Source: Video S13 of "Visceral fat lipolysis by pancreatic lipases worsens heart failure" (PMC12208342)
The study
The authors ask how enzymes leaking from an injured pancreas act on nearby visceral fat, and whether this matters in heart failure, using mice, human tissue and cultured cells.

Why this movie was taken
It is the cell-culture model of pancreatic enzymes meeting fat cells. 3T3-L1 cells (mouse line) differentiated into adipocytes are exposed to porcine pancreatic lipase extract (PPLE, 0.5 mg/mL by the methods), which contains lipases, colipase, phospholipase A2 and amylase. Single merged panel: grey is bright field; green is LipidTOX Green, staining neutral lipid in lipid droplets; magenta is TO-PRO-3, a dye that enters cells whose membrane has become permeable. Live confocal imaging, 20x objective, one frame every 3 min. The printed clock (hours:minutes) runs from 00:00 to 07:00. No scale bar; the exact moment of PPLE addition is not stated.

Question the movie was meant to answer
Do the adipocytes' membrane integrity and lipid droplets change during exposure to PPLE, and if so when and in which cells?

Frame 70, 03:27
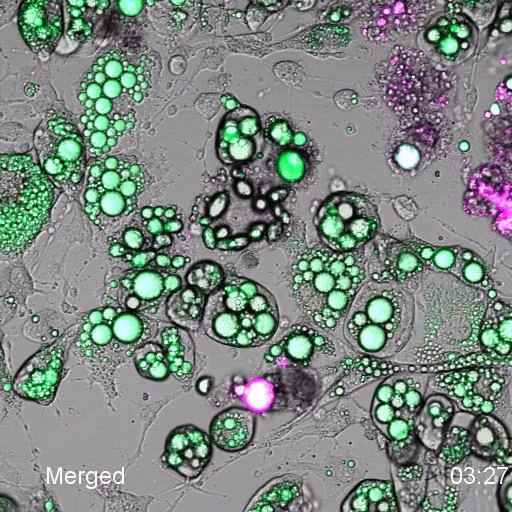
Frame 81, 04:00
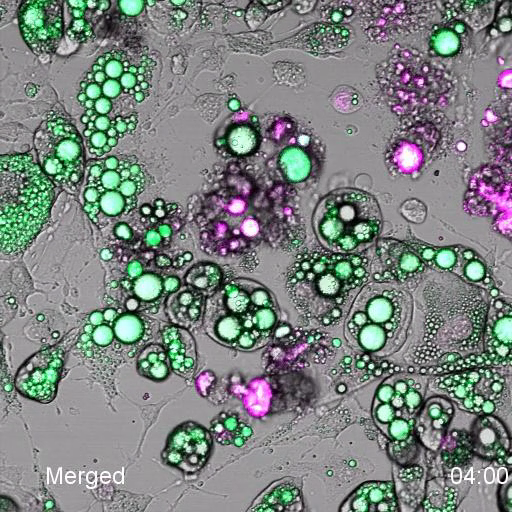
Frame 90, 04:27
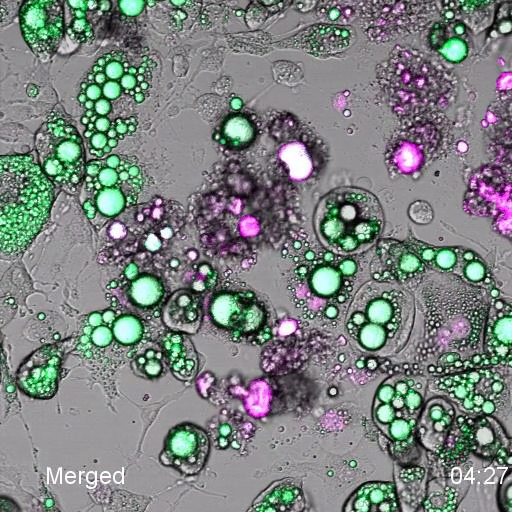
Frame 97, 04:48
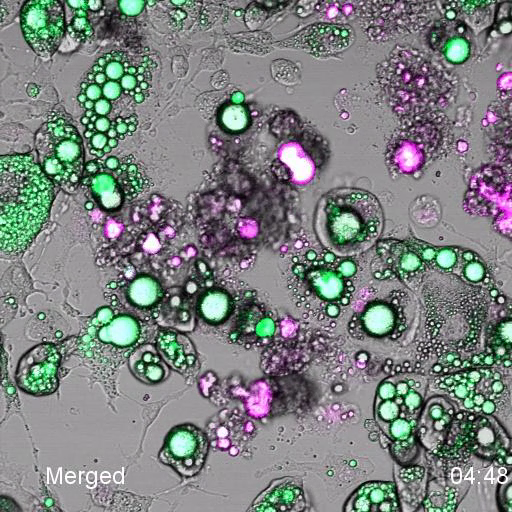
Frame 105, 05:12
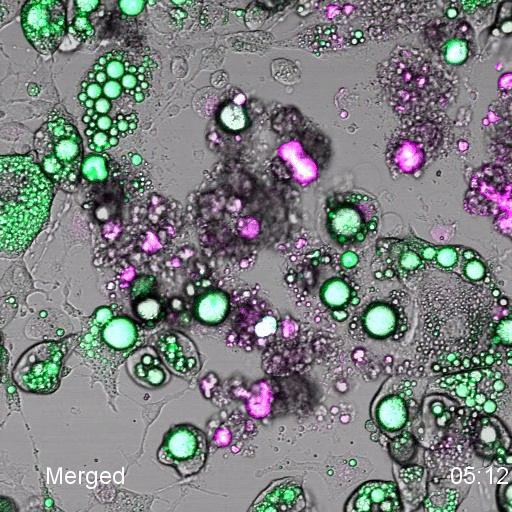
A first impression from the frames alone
Failing droplets divide into a smooth LipidTOX-bright drop and a rough, dim residue. Seen: several separate droplets bulge or dent, then a round bright drop leaves a textured remnant within minutes. Some freed drops later gain TO-PRO-3 too. A liquid oil drop has no reason to divide by itself. Inference: lipase products may form a stiff or contracting shell that breaks and expels unhydrolysed oil, renewing the surface for attack. This would make lipolysis stepwise rather than smooth, and LipidTOX loss in one droplet would partly be transfer of oil.

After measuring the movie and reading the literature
Fat droplets under lipase attack split in two
In one movie of fat cells exposed to pancreatic enzymes, five large fat droplets each split within about 6-21 minutes into smooth oil drops and a rough, darkening remnant; why they split was not tested.

What was not tested comes first. No call measured composition, depth, calcium or a shell, and no unmerged LipidTOX channel was opened. The cause is therefore inferred; the division is seen.

In this movie, adipocytes lose their outline, small droplets fuse, and some large fused droplets divide. At five of five sites inspected closely, a round drop roughened or lengthened and over about 6-21 minutes became a smooth drop, or two, beside a rough body that darkened. The sites were chosen for looking positive, so this gives no rate, and a sixth candidate was dropped because it did not shrink. Freed volumes were 57-91% of the parent; the 91% case is weak, since little was left behind. Overlap in depth is unlikely: fusion into one body was seen shortly before at the four sites checked, with volumes agreeing within 6-8%. At the ring cell, the residue released a second drop that grew from radius 6.0 to 9.1 pixels in two frames.

The brightness claim holds in part. Three of seven freed drops became clearly greener, one slightly and three did not. Green is saturated and mixed with bright field.

The controls lean towards active lipase without proving it. Large drops lacking a large successor 90 minutes later were 38.8% of samples with extract, 0% with orlistat, 2.9% with phospholipase and 19.5% with var-Na. This counts every kind of loss; only three of 21 distinct losses directly match division sites. Samples repeat drops, and most orlistat cells stayed impermeable. The better control is one fused drop in a permeable orlistat cell, whole for nearly six hours, although it too has a rough rim and a bud. Recombinant lipase with phospholipase shows related two-part drops; with var-Na one large drop shatters.

Separation of a product-rich phase from oil fits best. Structured phases inside digested emulsion droplets are known (PMC6906996). A contracting shell remains possible, but broad shared interfaces at two sites are equally expected of demixing. Freed drops were later altered at five of five sites, yet none was seen to divide again, so repeated rounds and surface renewal stay open.

Figures 6, 7 and S17 and the passages read count lost droplets and do not describe division. Six searches found no match; Patton and Carey 1979 was not opened. I score this as a vivid new case of known behaviour. Separate-channel z-stacks with Raman imaging, and lipase on cell-free droplets, would decide it.

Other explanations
1. Two overlapping droplets in depth (about 8%). For: single plane. Against: fusion into one body just before at four sites checked, elongation then pinching, freed volume never above the parent. No z-stack exists, so not excluded.
2. Mechanical break-up or failed fusion in dead cells (about 12%). For: all five events follow loss of cell outline and fusion. Against: one fused drop in a TO-PRO-positive cell under orlistat stays whole from about frame 22 to 141, and drops in permeable phospholipase-treated cells look intact in sampled frames. That orlistat drop has a rough rim and a lasting bud, so roughness alone is not specific to lipase.
3. Focus or display effect (about 5% for the shape change; likely contributes to green brightness). Against: shape changes are visible in bright field.
4. Other enzymes in the extract (about 10%). Against: related break-up with recombinant lipase + phospholipase; not seen with orlistat.

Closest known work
Nearest opened besides the source: PMC6906996 (passages). Same: lipolysis products form lamellar or inverse hexagonal phases inside digested oil droplets. Differs: X-ray scattering of marine-oil emulsions, no cells, no single-drop division. It cites Patton and Carey 1979 'Watching fat digestion' and Salentinig 2011, neither opened; either could describe related droplet behaviour.
PMC12208342 (source, passages): same movies, droplet loss only.
PMC3913038 (abstract only): Arf1/COPI buds droplets of about 60 nm; different machinery and scale.
Left as possibly new: micron-scale division of fused droplets in dying adipocytes, 5 sites in one movie. Six searches found no match.

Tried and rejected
Track lifetimes rejected: tracks near the size threshold break by flicker in every movie. First survival script returned nothing; a check replaced it, without the untreated movie. The 7 losses in mmc17 were not checked by eye. mmc17 gains red signal late and its field resembles Figure S17 (inactive PNLIP), so 'phospholipase alone' may not be exact; active lipase is absent under either label. LipidTOX intensity was not used as oil content. Early lower drop not counted.

